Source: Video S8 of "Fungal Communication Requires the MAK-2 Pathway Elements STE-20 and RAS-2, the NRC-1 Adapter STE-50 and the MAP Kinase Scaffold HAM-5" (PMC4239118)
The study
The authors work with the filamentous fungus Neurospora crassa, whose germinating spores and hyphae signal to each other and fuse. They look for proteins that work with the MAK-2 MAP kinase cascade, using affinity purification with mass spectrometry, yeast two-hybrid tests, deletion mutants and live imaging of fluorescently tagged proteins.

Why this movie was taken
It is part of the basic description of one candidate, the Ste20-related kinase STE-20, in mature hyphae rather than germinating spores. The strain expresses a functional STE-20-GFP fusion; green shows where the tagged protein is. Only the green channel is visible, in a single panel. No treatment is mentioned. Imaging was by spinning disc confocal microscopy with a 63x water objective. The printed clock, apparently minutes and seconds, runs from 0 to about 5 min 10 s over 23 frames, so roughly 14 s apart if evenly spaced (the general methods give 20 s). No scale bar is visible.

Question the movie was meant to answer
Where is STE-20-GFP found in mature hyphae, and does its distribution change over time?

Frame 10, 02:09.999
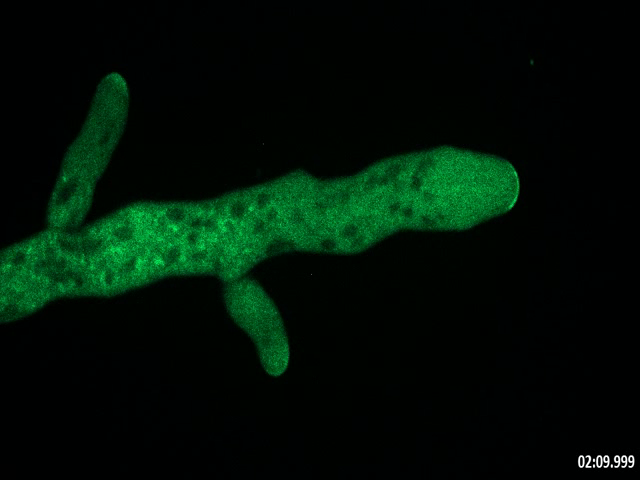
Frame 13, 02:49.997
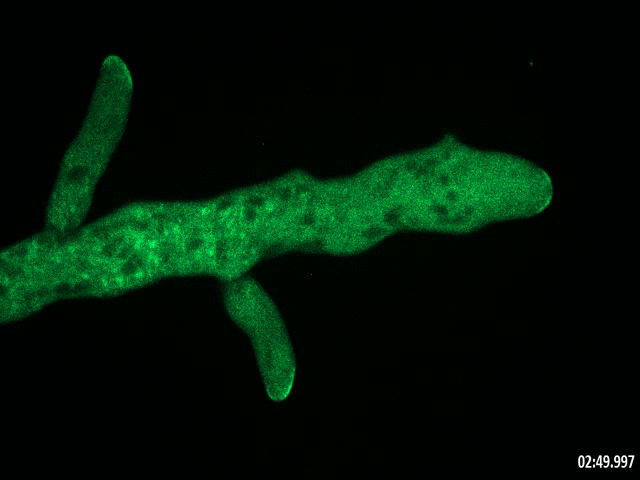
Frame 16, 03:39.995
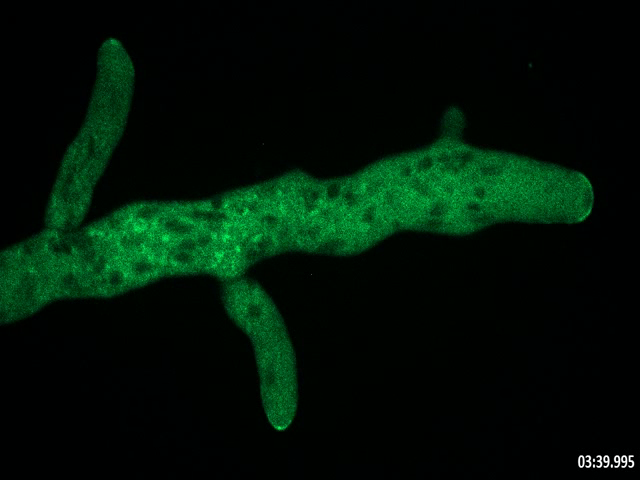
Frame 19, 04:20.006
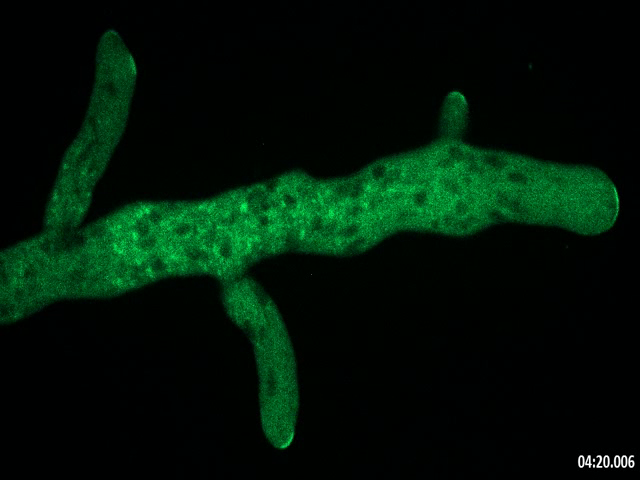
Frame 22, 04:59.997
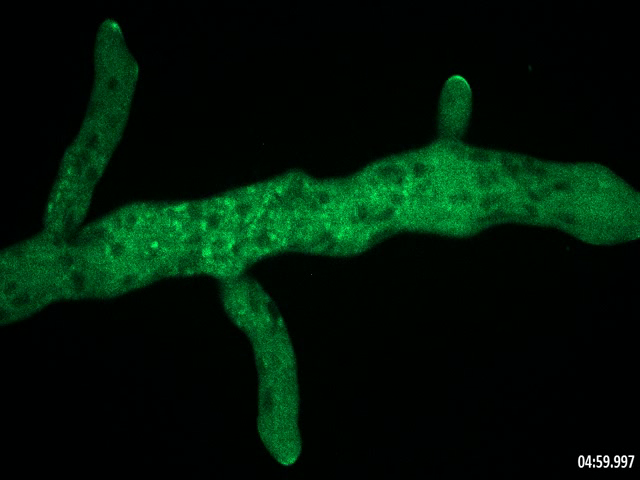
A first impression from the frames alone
A new branch emerges and becomes a tube before a STE-20 crescent is detectable. Seen: a low bump at 150 s, a peg at 170 s and a short tube by 220 s carry only faint or diffuse signal; a clear crescent appears at 260 s and persists with fluctuations to 310 s. At 150 s the bump's outline is about as crisp as the neighbouring wall, so weak labelling then is probably real; from 170 to 240 s the tube is dim and blurred. Established: CDC-42 gathers at Neurospora branch sites before emergence. Inference: STE-20 may be a late recruit that stabilises or boosts an established tip rather than choosing the site. The alternative is that the tip grew into focus.

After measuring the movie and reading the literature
New branch's missing protein cap: focus not excluded
In the one fungal branch seen emerging, a bright cap of the signalling protein STE-20 shows only once the branch is a short tube, but the branch becomes sharper and brighter at the same moment, so late arrival cannot be told from growth into focus.

The test this claim needs, a z-stack of several emerging branches with a membrane marker, cannot be run: there is one emerging STE-20-GFP branch in one single-plane movie. Late arrival of STE-20 is therefore untested.

What is seen is as described. A bump appears at 120-150 s, a peg at 170 s and a tube by 220 s; no crescent is resolved in 10 of 10 frames from 120 to 240 s, and one is present in 5 of 5 from 260 s.

In this branch other things change at the same step. The tip edge sharpens from 4 to 2 px, the right side wall from 4.8 to 3.0 px, and the cytoplasm brightens from 56 to 73 and then 97, without a brightness step in the whole hypha. A membrane cap alone should not do this; a tip entering the focal plane would. The bump's crispness at 150 s does not help, because its neighbouring wall is equally soft. The lower branch carries a weak cap when shorter than this tube, and one low shoulder bump has a strong crescent at 0 s, so early caps are possible; no branch grew from that shoulder in view.

Several measurements weaken the focus reading. On the two other side branches cap strength follows tip-edge width, but a cap itself sharpens that edge. With the side wall as an independent gauge, the relation vanishes in the lower branch (rho 0.03) and is moderate in the left (-0.46), and cytoplasmic brightness shows none. In 4 of 9 low-cap frames on those branches the side wall is sharp, so caps do come and go in focus. The left branch shows caps with cytoplasm as dim as the early new tube. The strongest cap survives blur matched to the early tube, though weaker ones do not. The left side wall of the new tube does not step cleanly, and the RAS-2 branch stays soft without any focus event.

I put focus at about 55%, true late recruitment at 20%, a low phase of fluctuation at 20% and thinness alone at 5%.

The source paper reports an apical crescent and collar; the passages, Figure S5 and Figure 5 show no branch timing. CDC-42 and RAC precede emergence; BUD-6 is a known late arrival. A genuine delay would be a new case of a known kind. Verdict: the sequence is confirmed in one branch, its cause cannot be told, and focus is the likeliest reason.

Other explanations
1. STE-20 truly late at this tip, about 20%. For: no crescent in 10 of 10 frames over 2 min; the strongest cap would survive lateral blur; BUD-6 is a known late protein. Against: simultaneous sharpening and brightening; the lower branch's cap at a shorter length; the shoulder cap.
2. Real fluctuation with a low phase during emergence, about 20%. For: caps vary from 0.81 to 2.46 and 0.94 to 2.52, and vanish in tips with sharp flanks. Against: gaps on the other two branches last one or two frames, this one about 2 min.
3. Thin or tapering young tube, about 5% alone. For: the RAS-2 branch (n = 1) keeps a soft tip edge (7-12 px from frame 16 on), so softness can occur without a focus event. Against: STE-20 tube width rises only 20.7 to 23.5 px at the step.
4. Bleaching or exposure change: not supported; whole-hypha mean 103 to 94, no jump at frame 19.

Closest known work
Nearest: PMC3265482 (passages opened): BUD-6-GFP never seen at incipient branch points, appears with and not before the Spitzenkörper. Same idea of late recruitment, different protein.
PMC3210136 (opened): CDC-42 accumulates at future branch sites >=1 min and RAC <=20 s before emergence; Cla4/Ste20 kinases named as potential effectors; no STE-20 imaging in the passages read.
PMC12387980 (opened): fimbrin patches gather at the emerging branch, then cap, then collar.
PMC3521734 (opened): MSS-4 collar; a lipid reporter labels emerging branches.
PMC4239118 (source, opened).
Left as new if real: only the timing of STE-20 at one branch; eight searches found no report of it, which is not proof of absence.

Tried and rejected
Exposure or bleaching step: none. Bump crispness as proof of focus: neighbour equally soft. Cap against tip-edge width as a focus test: circular; the independent flank test failed in the lower branch and was moderate in the left. Cytoplasmic brightness as a general focus gauge: no relation to cap on the other branches. Main apex: single-axis ratio unreliable. Edge widths on the bump (frames 11-15): ill-defined. RAS-2 branch: tip edge usable from frame 16; the branch/parent ratio was discarded because the parent box evidently missed the hypha.

